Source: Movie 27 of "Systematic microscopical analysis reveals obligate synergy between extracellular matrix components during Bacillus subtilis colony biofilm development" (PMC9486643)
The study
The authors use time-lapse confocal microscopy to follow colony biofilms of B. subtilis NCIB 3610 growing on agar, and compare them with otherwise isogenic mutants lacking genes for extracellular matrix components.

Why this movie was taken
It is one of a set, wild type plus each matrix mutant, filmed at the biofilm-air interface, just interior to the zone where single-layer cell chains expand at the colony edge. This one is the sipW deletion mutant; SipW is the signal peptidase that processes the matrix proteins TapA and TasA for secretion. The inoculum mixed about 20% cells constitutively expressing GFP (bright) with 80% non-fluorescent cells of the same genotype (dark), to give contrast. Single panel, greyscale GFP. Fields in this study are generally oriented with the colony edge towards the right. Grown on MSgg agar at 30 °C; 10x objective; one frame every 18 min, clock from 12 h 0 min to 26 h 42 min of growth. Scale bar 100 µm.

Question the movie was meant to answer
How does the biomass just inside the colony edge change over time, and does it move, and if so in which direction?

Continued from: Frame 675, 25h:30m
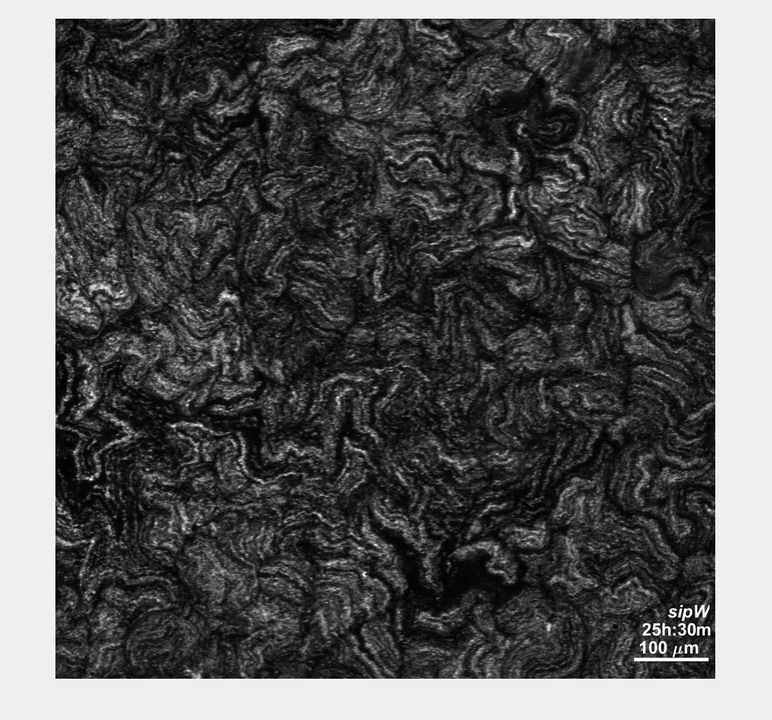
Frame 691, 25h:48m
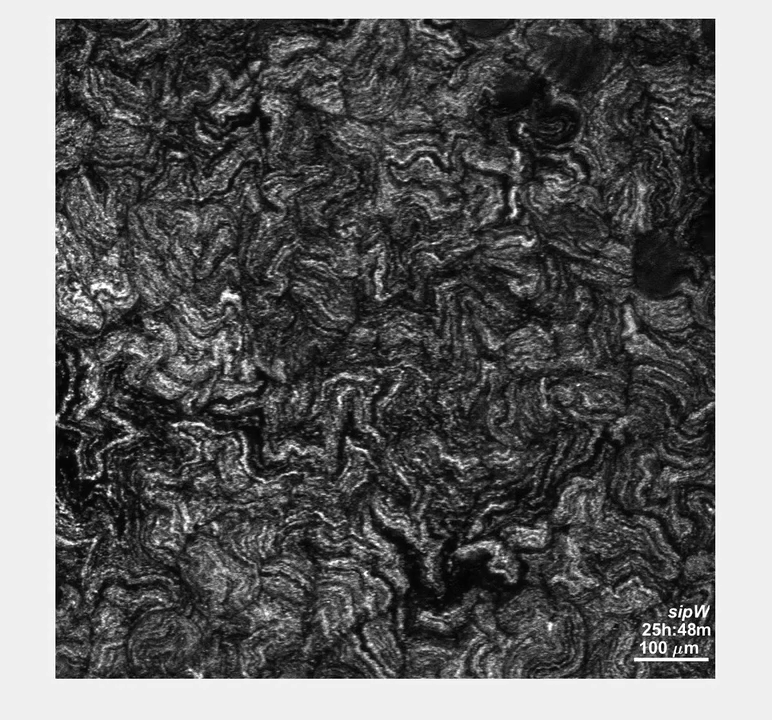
The *sipW* biomass remains locked in its folds, with no visible buckling, slippage between packets or breakage. Interior zigzags, hairpins and the brightest GFP kink keep their shape while creeping about 2.5 µm toward the presumed colony edge, and edge-side strands follow by only about 1.5 µm. The shortening between them, about 1 µm in 18 minutes, is too small to change any fold visibly.

GFP brightens across the interior while edge-side packets dim, the familiar focal swing rather than new GFP synthesis. The rounded packet near the edge that had regained strands on only one side is now dark throughout, still with a smooth border, while the elongated packet keeps faint parallel strands. That order fits graded height, with the rounded packet farther from the focal plane and probably domed or tilted. Some darkened packets retain a dull, even haze, whereas the deep interior creases stay blacker in both states. The haze is probably out-of-focus light from intact GFP chains, which would again separate packet relief from the creases.

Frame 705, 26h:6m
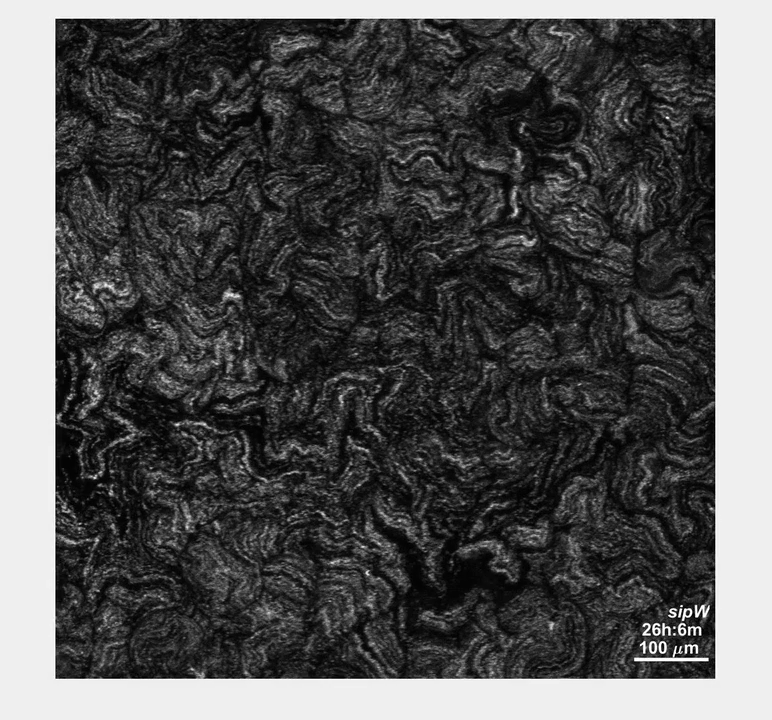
The *sipW* biomass stays locked in its folds, with no new buckling, slippage between packets or breakage. Interior zigzags, hairpins and the brightest GFP kink creep about 2.4 µm toward the presumed colony edge and edge-side strands about 1.5 µm, so the interior keeps gaining slightly on the front.

GFP dims across the interior while edge-side packets regain it, another focal swing rather than changed expression. Recovery is fuller than at 25h:30m. The rounded packet near the edge now shows faint curved strands over much of its area, including parts that stayed dark then, and the elongated packet's wavy strands are crisp. This supports a domed or tilted packet whose chains remained intact throughout, and counts against lost cells on its dark side.

Next to the curled bundle, however, part of the darkest cluster becomes an irregular black gap beside reappearing strands. That gap is probably a true crease or non-fluorescent kin, so I was wrong to treat the whole cluster as simply out-of-focus packets.

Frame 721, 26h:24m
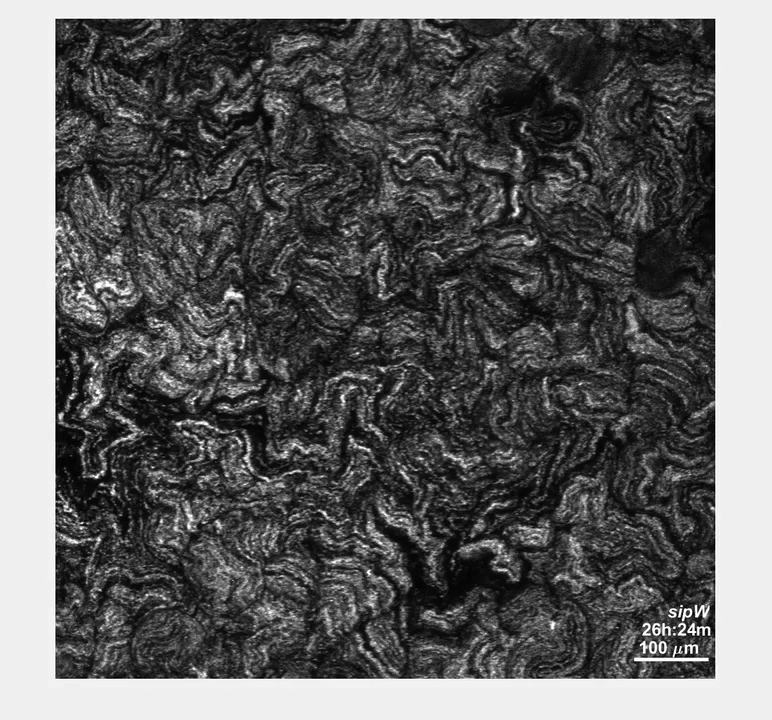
The *sipW* biomass stays locked in its folds, with no new buckling, slippage between packets or breakage. The interior zigzag, the hairpins and the brightest GFP kink keep their shape and neighbours while creeping about 2.3 µm toward the presumed colony edge, against about 1.4 µm for edge-side strands. Growth stress, if it drives this, shortens the layer by about 1 µm per 18 minutes without visibly reworking any chain packet.

GFP brightens across the interior while edge-side packets dim, another focal swing rather than new GFP synthesis. The rounded packet near the edge loses its strands again but keeps a smooth border and dull haze, and a packet beside the curled bundle blurs to a similar haze. The elongated packet only fades, fitting graded height. The irregular gap by the curled bundle stays black in both states, which supports a crease or non-fluorescent kin there. Whether the alternating packets bulge or dip remains unresolved.

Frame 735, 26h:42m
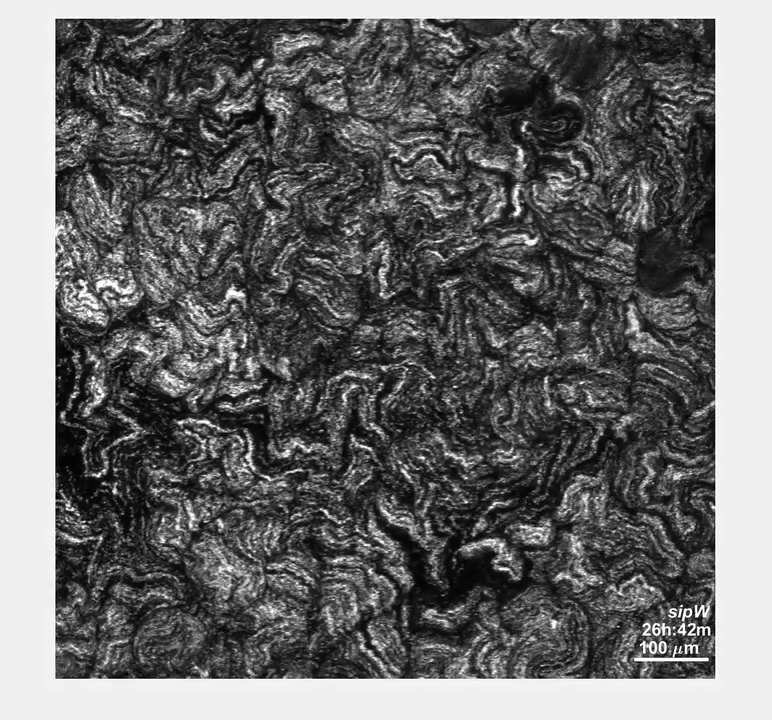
The *sipW* biomass ends the movie locked in its folds and still creeping. Interior zigzags, hairpins and the bright GFP kink keep their shape and neighbours and shift about 2.4 µm toward the presumed colony edge, against about 1.5 µm for edge-side strands.

GFP strands sharpen across nearly all the biomass, this time without the usual reversal at the edge side: the packets there brighten too. The rounded packet regains only faint strands and stays dull with a smooth border, and the black gap beside the curled bundle persists. The focal plane therefore probably moved little, toward better focus on most chains, with the rounded packet still lying largely out of it.

Over the whole movie, this mutant biomass first buckled into packets, then shifted toward the presumed colony edge as an interlocked layer that shortened slightly along the way. Buckling and shortening are properties of the biomass and do not require normal TapA–TasA processing. How much of the common shift is colony movement rather than drift cannot be settled here, and SipW's quantitative contribution needs the wild type.

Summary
*B. subtilis* cells in this colony divide without separating, so chains lengthen against their neighbours and build up compressive stress. GFP lineages show the result. At 12 h they were long, continuous strands folded into hairpins, with finer crumpling toward the interior. The outermost strands moved outward about 24 µm by 14 h 6 min, mostly before 13 h 30 min, while the interior barely moved. From then until 18 h 36 min the field hardly flowed; edge-side strands instead buckled into packets of parallel chains separated by dark seams. From 18 h 54 min the packets kept their neighbours and the whole layer shifted toward the presumed colony edge until the end. The interior moved at about 10 µm per hour, later about 8.5, and the edge side at 8 to 9, later about 5. From about 19 h, and strongly after 22 h 30 min, repeated brightening and dimming mostly reflected focus on uneven relief. Without SipW, TapA and TasA should not be processed normally, so entanglement, chaining and the remaining matrix probably hold the packets together.

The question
The biomass changes and moves. It first folds from ribbons into packets, with edge-side material moving outward. It then translates toward the presumed edge: from 20 h 6 min to 26 h 42 min the interior moves about 60 µm and edge-side strands about 45 µm, with roughly 10 µm of sideways movement. Whether that common translation belongs to the colony is not settled. It began across the whole field within one 18-min interval, with a 4 µm sideways step, as stage drift or slip over the agar would. In the same set, the *tapA* field also starts moving abruptly and with sideways jolts, at 17 h 6 min; *epsH* and *tasA* fields barely translate late, and *bslA* biomass moves inward. The unequal shift within the *sipW* field cannot be drift, so real shortening is secure. Edge direction is inferred from the study's convention, thickening is not measured, and SipW's contribution requires the wild type.

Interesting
1. The strain gradient reverses. The edge side moved more before 14 h; the interior moved more after 18 h 54 min, shortening the field by about 20 µm, or 2.8%, concentrated in its middle. The rate rose from about 2 to over 3 µm per hour, with no matching shrinkage along the edge, which argues against a change of magnification. The front may become more resistant while growth continues behind it. Confident about shortening, unsure of its cause. Test: track lineages against beads fixed in the agar, which also removes drift, with z-stacks to measure thickening.

2. The same edge-side packets repeatedly fall out of focus while neighbours stay sharp, so each probably holds a different height, locked in by compression. In other chaining *B. subtilis* biofilms, stress lifts chains vertically at threefold defects [PMC6533293]. Confident about relief, unsure whether they bulge or dip. Test: confocal z-stacks or surface profilometry.

3. Some dark creases persist through focal swings. Followed as they move, two of them, in the deep interior and mid-field, widen modestly after 20 h 6 min, though focus and brightness add uncertainty. They could be opening folds, non-fluorescent kin or local cell death, which is linked to wrinkling in other *B. subtilis* biofilms [PMC9600695]. Uncertain. Test: label the dark cells with a second fluorophore, add a dead-cell stain, and compare wild type.

